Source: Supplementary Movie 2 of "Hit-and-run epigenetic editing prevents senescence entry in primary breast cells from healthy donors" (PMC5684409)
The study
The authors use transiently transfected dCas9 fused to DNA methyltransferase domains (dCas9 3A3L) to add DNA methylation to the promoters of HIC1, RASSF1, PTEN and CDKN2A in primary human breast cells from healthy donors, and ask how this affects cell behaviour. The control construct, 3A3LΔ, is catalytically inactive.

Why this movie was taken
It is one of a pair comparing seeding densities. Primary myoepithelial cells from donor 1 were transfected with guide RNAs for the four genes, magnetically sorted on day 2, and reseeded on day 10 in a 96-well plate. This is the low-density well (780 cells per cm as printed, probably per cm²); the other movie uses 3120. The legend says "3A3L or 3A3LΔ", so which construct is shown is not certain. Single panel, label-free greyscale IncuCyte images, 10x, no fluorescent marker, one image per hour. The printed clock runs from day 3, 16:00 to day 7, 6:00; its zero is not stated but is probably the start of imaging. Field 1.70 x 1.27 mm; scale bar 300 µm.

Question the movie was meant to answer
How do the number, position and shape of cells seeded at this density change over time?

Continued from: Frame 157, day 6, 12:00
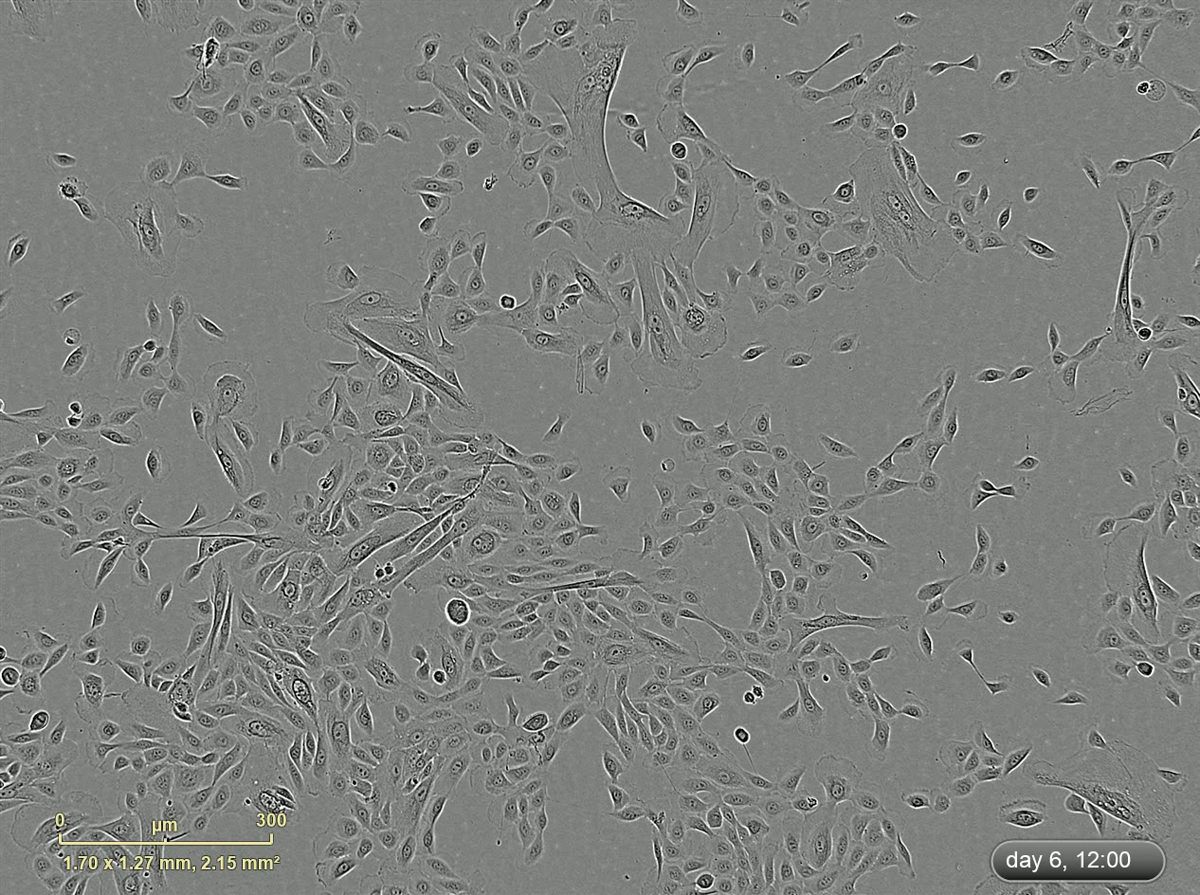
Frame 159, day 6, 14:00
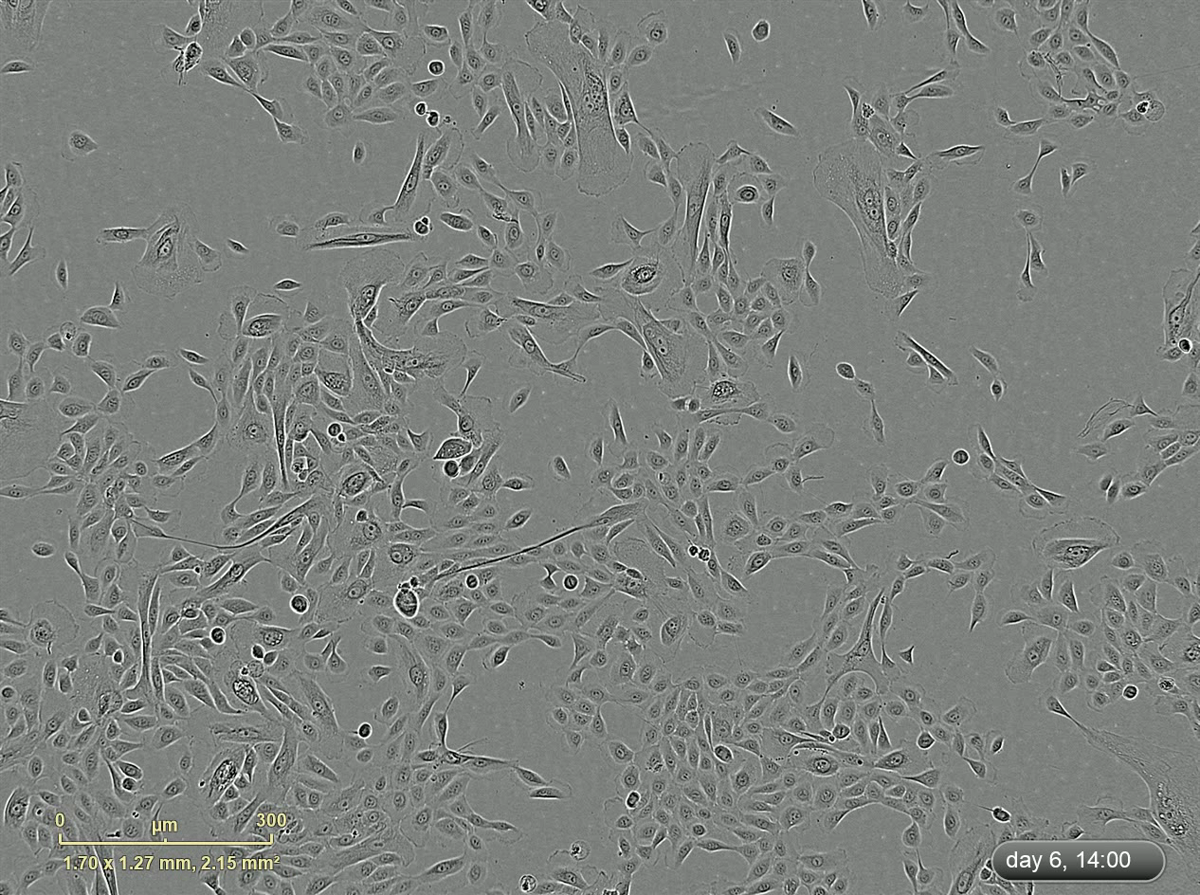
The large cell that rounded by 12:00 is still a single sphere at 13:00 and 14:00, so the mitosis I expected again looks prolonged. By 14:00 two or three small refractile bodies sit against one side, probably blebs, though small rounded neighbours could look the same. This resembles the earlier giant and fits a stalled mitosis or detachment with cortical contraction; division, slippage or death remains possible. Small cells still divide: rounded doublets appear at several sites each hour, many probably in cytokinesis. Numbers look similar to slightly higher, roughly 700, within border-traffic error.

The bare wedge widens while the small cells on its far side pack into a compact, polygonal patch, suggesting that local contacts and crowding can tighten one lobe as others disperse.

Giants remain contractile. One spindle within the crowd swings upward and draws out over two hours into a taut strand of about 0.3 mm. The concave arc near the upper border loses its form after 13:00, and by 14:00 the giant there has a broad, rounded margin, consistent with released tension followed by lamellipodial respreading.

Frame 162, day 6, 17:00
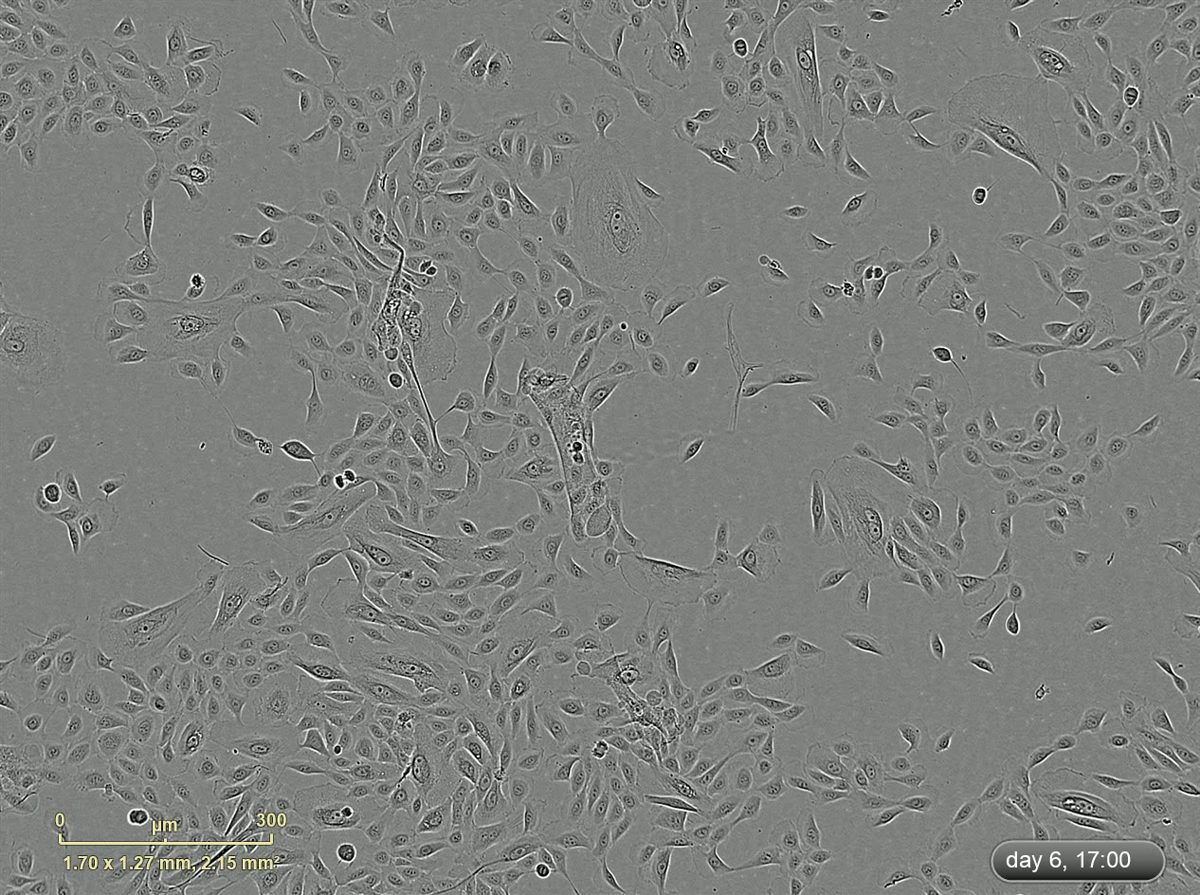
The view itself shifts by about half a millimetre between 14:00 and 15:00, since several giants reappear in the same relative arrangement, so migration and counts cannot be read across that hour. The blebbing giant and the sheet's bare wedge leave the view, their fates unknown.

At 15:00 the small myoepithelial cells look flatter and rounder, then regain tapered shapes by 17:00. They may be briefly relaxing and rebuilding polarity after plate handling or a medium change, though altered focus could contribute. They keep dividing: rounded doublets at 15:00 have respread by 16:00, and new ones appear by 17:00.

Giants still cycle between tension and spreading. One narrow giant broadens into a disc by 16:00, while another draws out a taut process by 17:00. A granular giant lower in the field retracts within an hour into a narrow, vacuole-rich mass and stays that way, suggesting contraction with membrane blistering, or early degeneration.

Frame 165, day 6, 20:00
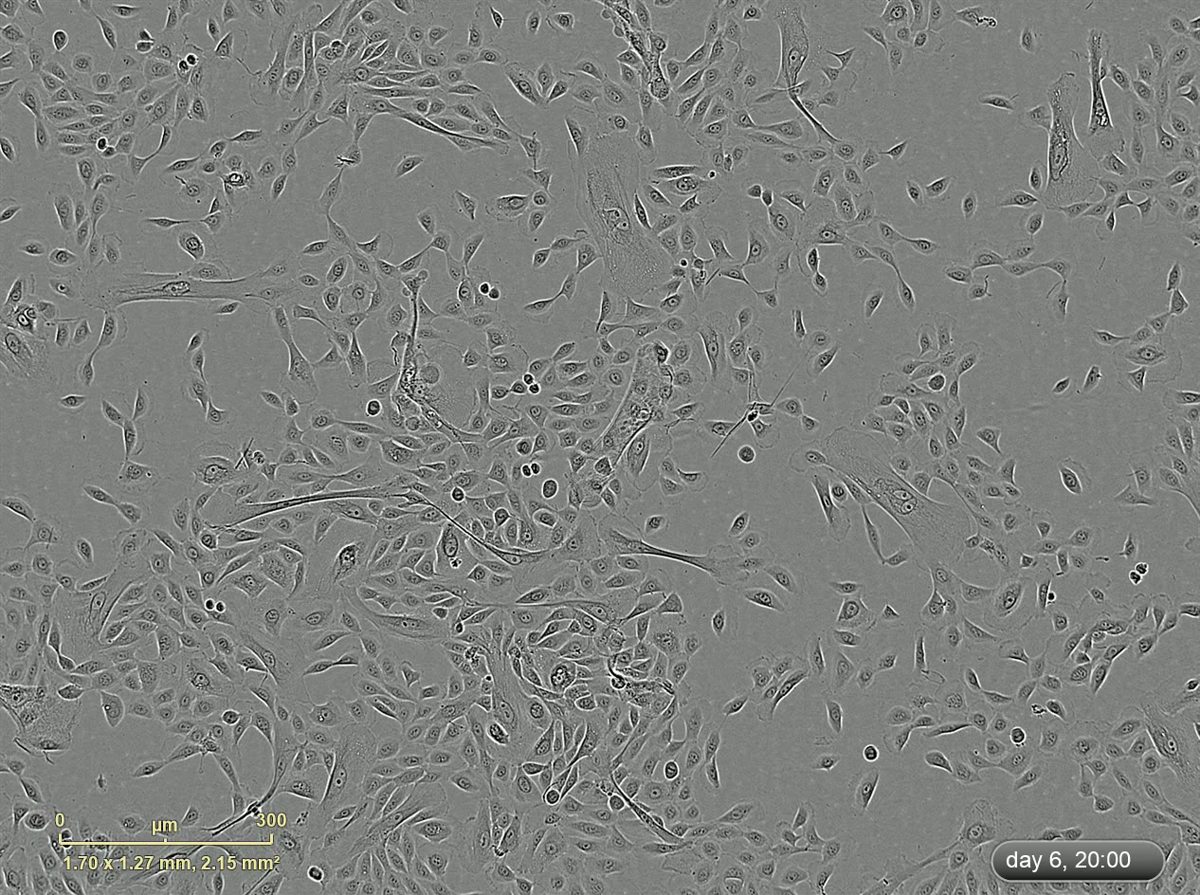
An enlarged myoepithelial cell now appears to complete division, so at least some large cells retain a working cytokinesis machinery. At 18:00 a refractile doublet, each half nearly 30 µm across, occupies a site that held large spread cells an hour before. By 19:00 two flattened cells lie there, joined by an arched margin, as expected of daughters respreading around a remaining bridge. With the giants that stayed round for hours, this suggests that size alone does not determine mitotic outcome. Smaller doublets continue to appear and disperse, and numbers reach perhaps 750-800, partly through traffic.

Small cells also crawl into the bare space beside the central crowd, extending it by 20:00 without forming a closed sheet.

Two broad giants in the crowd narrow progressively after 17:00, arching at 19:00; by 20:00 one is a straight spindle about 0.3 mm long and the other trails a taut strand. A vacuole-rich giant above them stays attached and shifts about 0.1 mm, which weakens the case for its imminent death.

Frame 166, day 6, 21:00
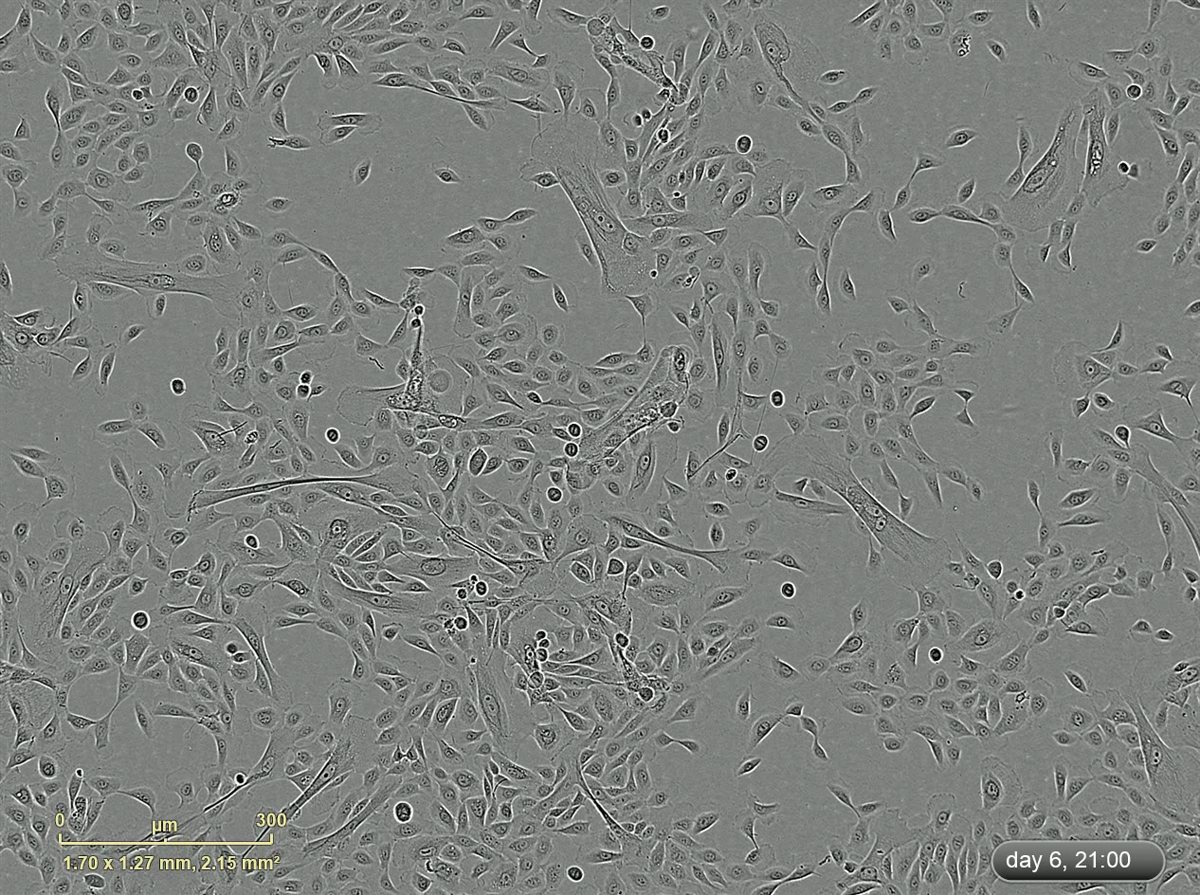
Division is the clearest activity this hour. More tightly rounded myoepithelial cells appear across the view, and several show a dark central bar, probably chromosomes aligned at metaphase. One loosely rounded, oval cell in the central crowd has tightened into a sphere with such a bar, consistent with entry into mitosis. Two small doublets nearby are gone, probably because their daughters respread. Sampled hourly, this could be a chance cluster rather than a faster rate; numbers stand at about 800.

The vacuole-rich giant now has a thin, fan-shaped lamella beside its body, probably its own, and its upper strand is shorter, further evidence against imminent death. The giants remain out of step with one another: the upper-central one narrows to a straight-edged spindle and another to its lower right also narrows, while the two at upper right broaden. Contraction and spreading are therefore probably controlled cell by cell. In the lower crowd, refractile bodies cluster among radiating spindles; they could be dividing or dying cells.

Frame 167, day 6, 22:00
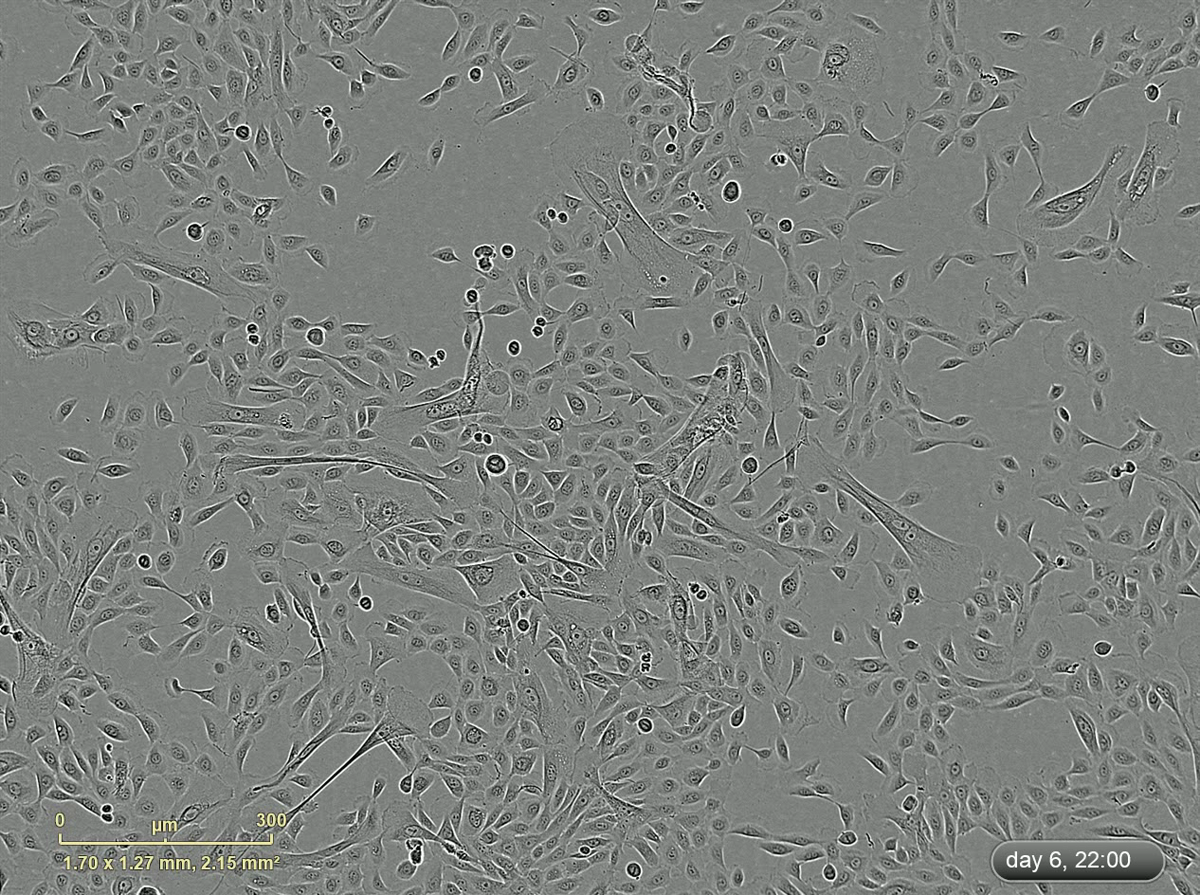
Division is still the main activity, and several myoepithelial cells have moved on from the rounded stage seen an hour ago. Few of those lone spheres remain at their expected sites, while new refractile doublets appear, especially above the central crowd, probably through cytokinesis. There, a large oval cell seems to have rounded into a refractile sphere about 30 µm across with a dark internal bar, suggesting mitotic entry in a moderately enlarged cell. The whole view shifts by roughly 40 µm, so small displacements are not migration.

The refractile cluster in the lower crowd has largely dispersed. Some of its cells probably respread after division, but a beaded clump near its former site looks more like a fragmenting or blebbing cell, so death may also contribute.

The giants still reshape independently. A narrow one near the upper border becomes a broad disc, probably by lamellipodial spreading, while the one right of the crowd narrows into a concave-edged spindle, consistent with actomyosin tension. The vacuole-rich giant stays attached with its strand extended.

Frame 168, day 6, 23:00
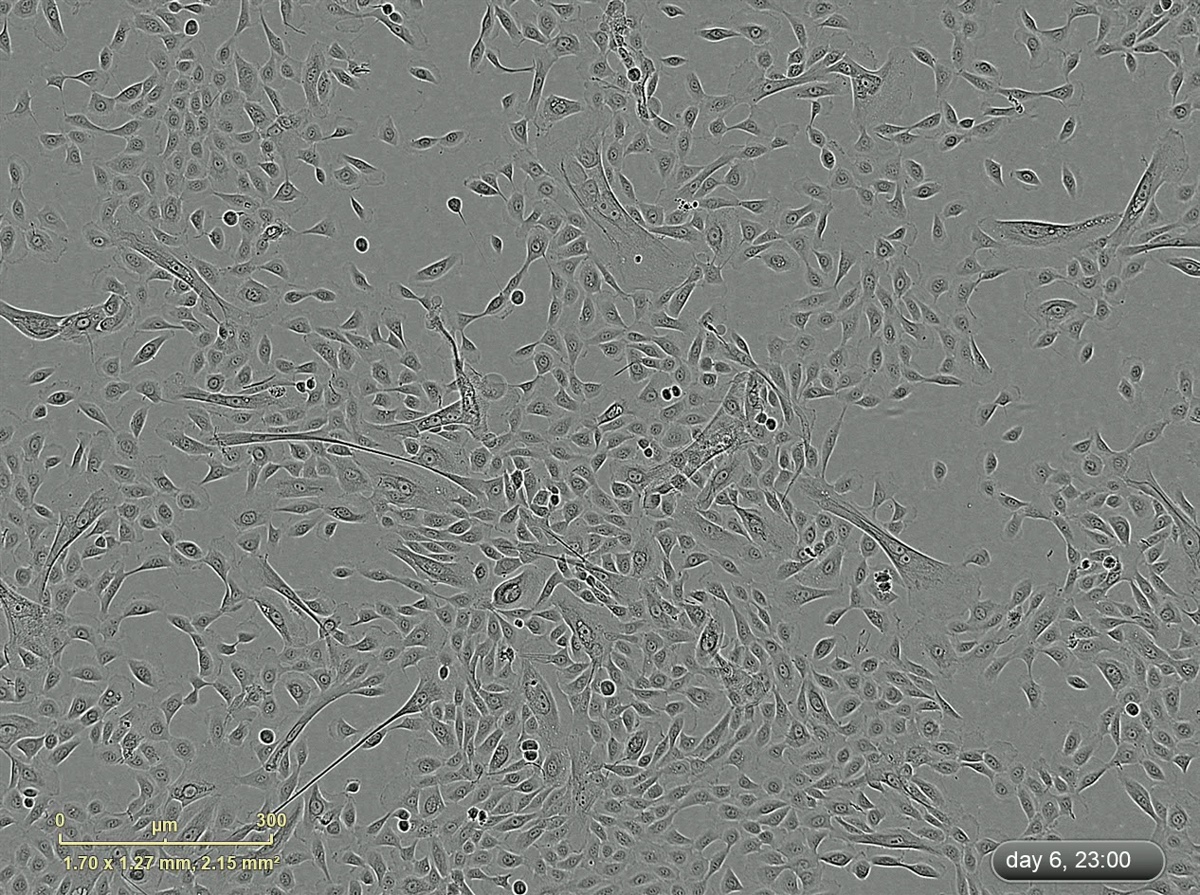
Division continues as brief, staggered episodes: the refractile doublets above the central crowd have gone, probably because their daughters respread, while new ones appear within it. A large doublet in the lower crowd, each half about 25 µm across, probably reflects late mitosis in an enlarged myoepithelial cell. The 30 µm sphere is no longer recognisable, and smaller rounded cells nearby cannot be assigned as its daughters. Another broad, large-nucleated cell has become thicker and oval, perhaps starting to round.

Several giants narrow together this hour, including the upper-right pair and those at the left, while the upper-central one stays broad. This qualifies my picture of fully independent cycling; coincidence or a shared mechanical or medium cue could explain it. Small cells crawl into one gap as another opens, so the crowd remains fluid. A beaded clump right of the crowd may be blebbing or dying cells, but total numbers have not clearly changed.

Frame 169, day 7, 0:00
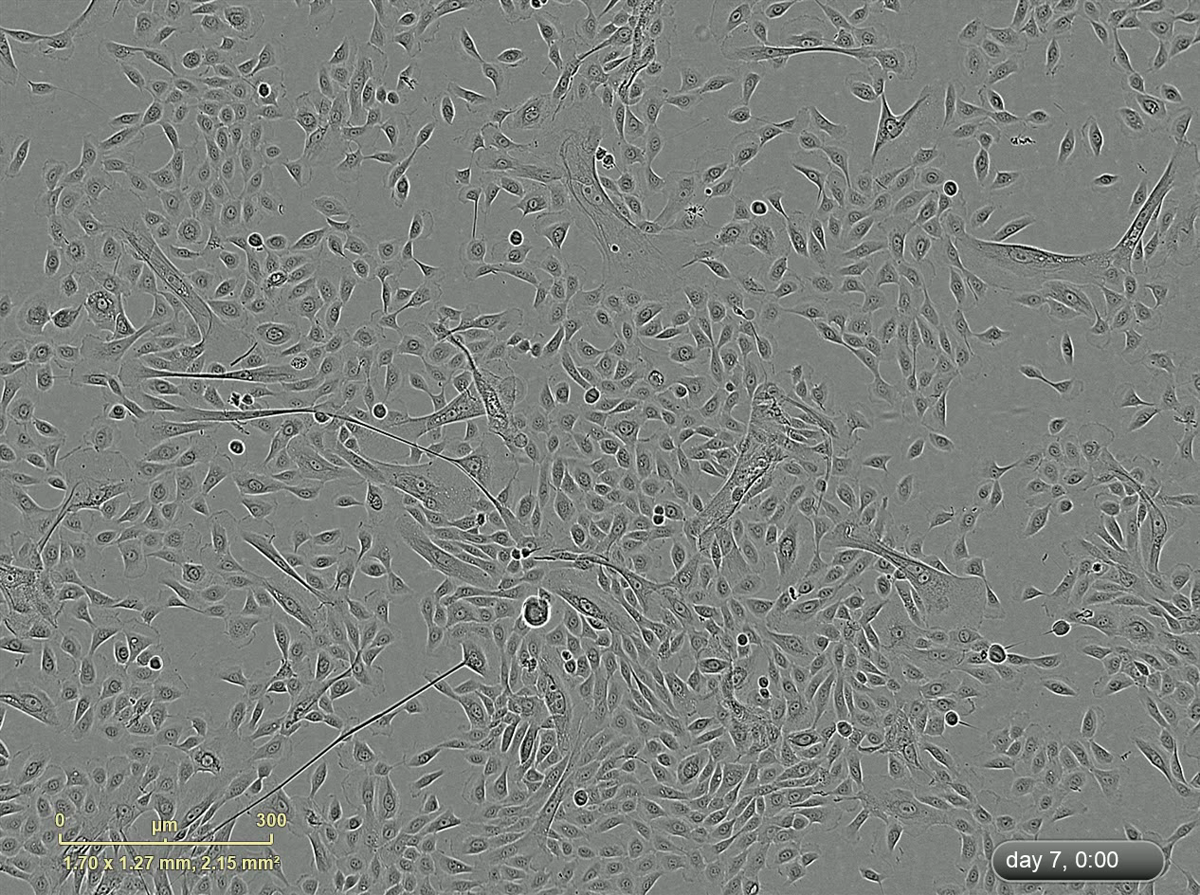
The thickened, oval myoepithelial cell in the lower crowd has rounded up: within an hour it is a refractile sphere about 40 µm across. Mitotic entry is the likeliest cause, with cortical actomyosin tightening as adhesions release. The giants that earlier stayed round for hours began this way, so completion cannot be assumed, and detachment remains possible.

Another enlarged cell probably did finish. Near the former site of the large doublet, two elongated cells now lie side by side, as expected of daughters respreading. Small cells also continue to divide, with new doublets and a sphere bearing a dark central bar. The beaded clump right of the crowd is no longer recognisable, so respreading or detachment is as plausible as death. Numbers are about 900-950, more than an hour's divisions alone can be read from against border traffic.

The shared narrowing of the giants was brief: one at upper right broadens into a concave-edged sheet while another thins into a dumbbell. In the lower left, a taut process lengthens from at least 0.25 to about 0.4 mm behind a compact cell body, supporting migration-driven stretching.

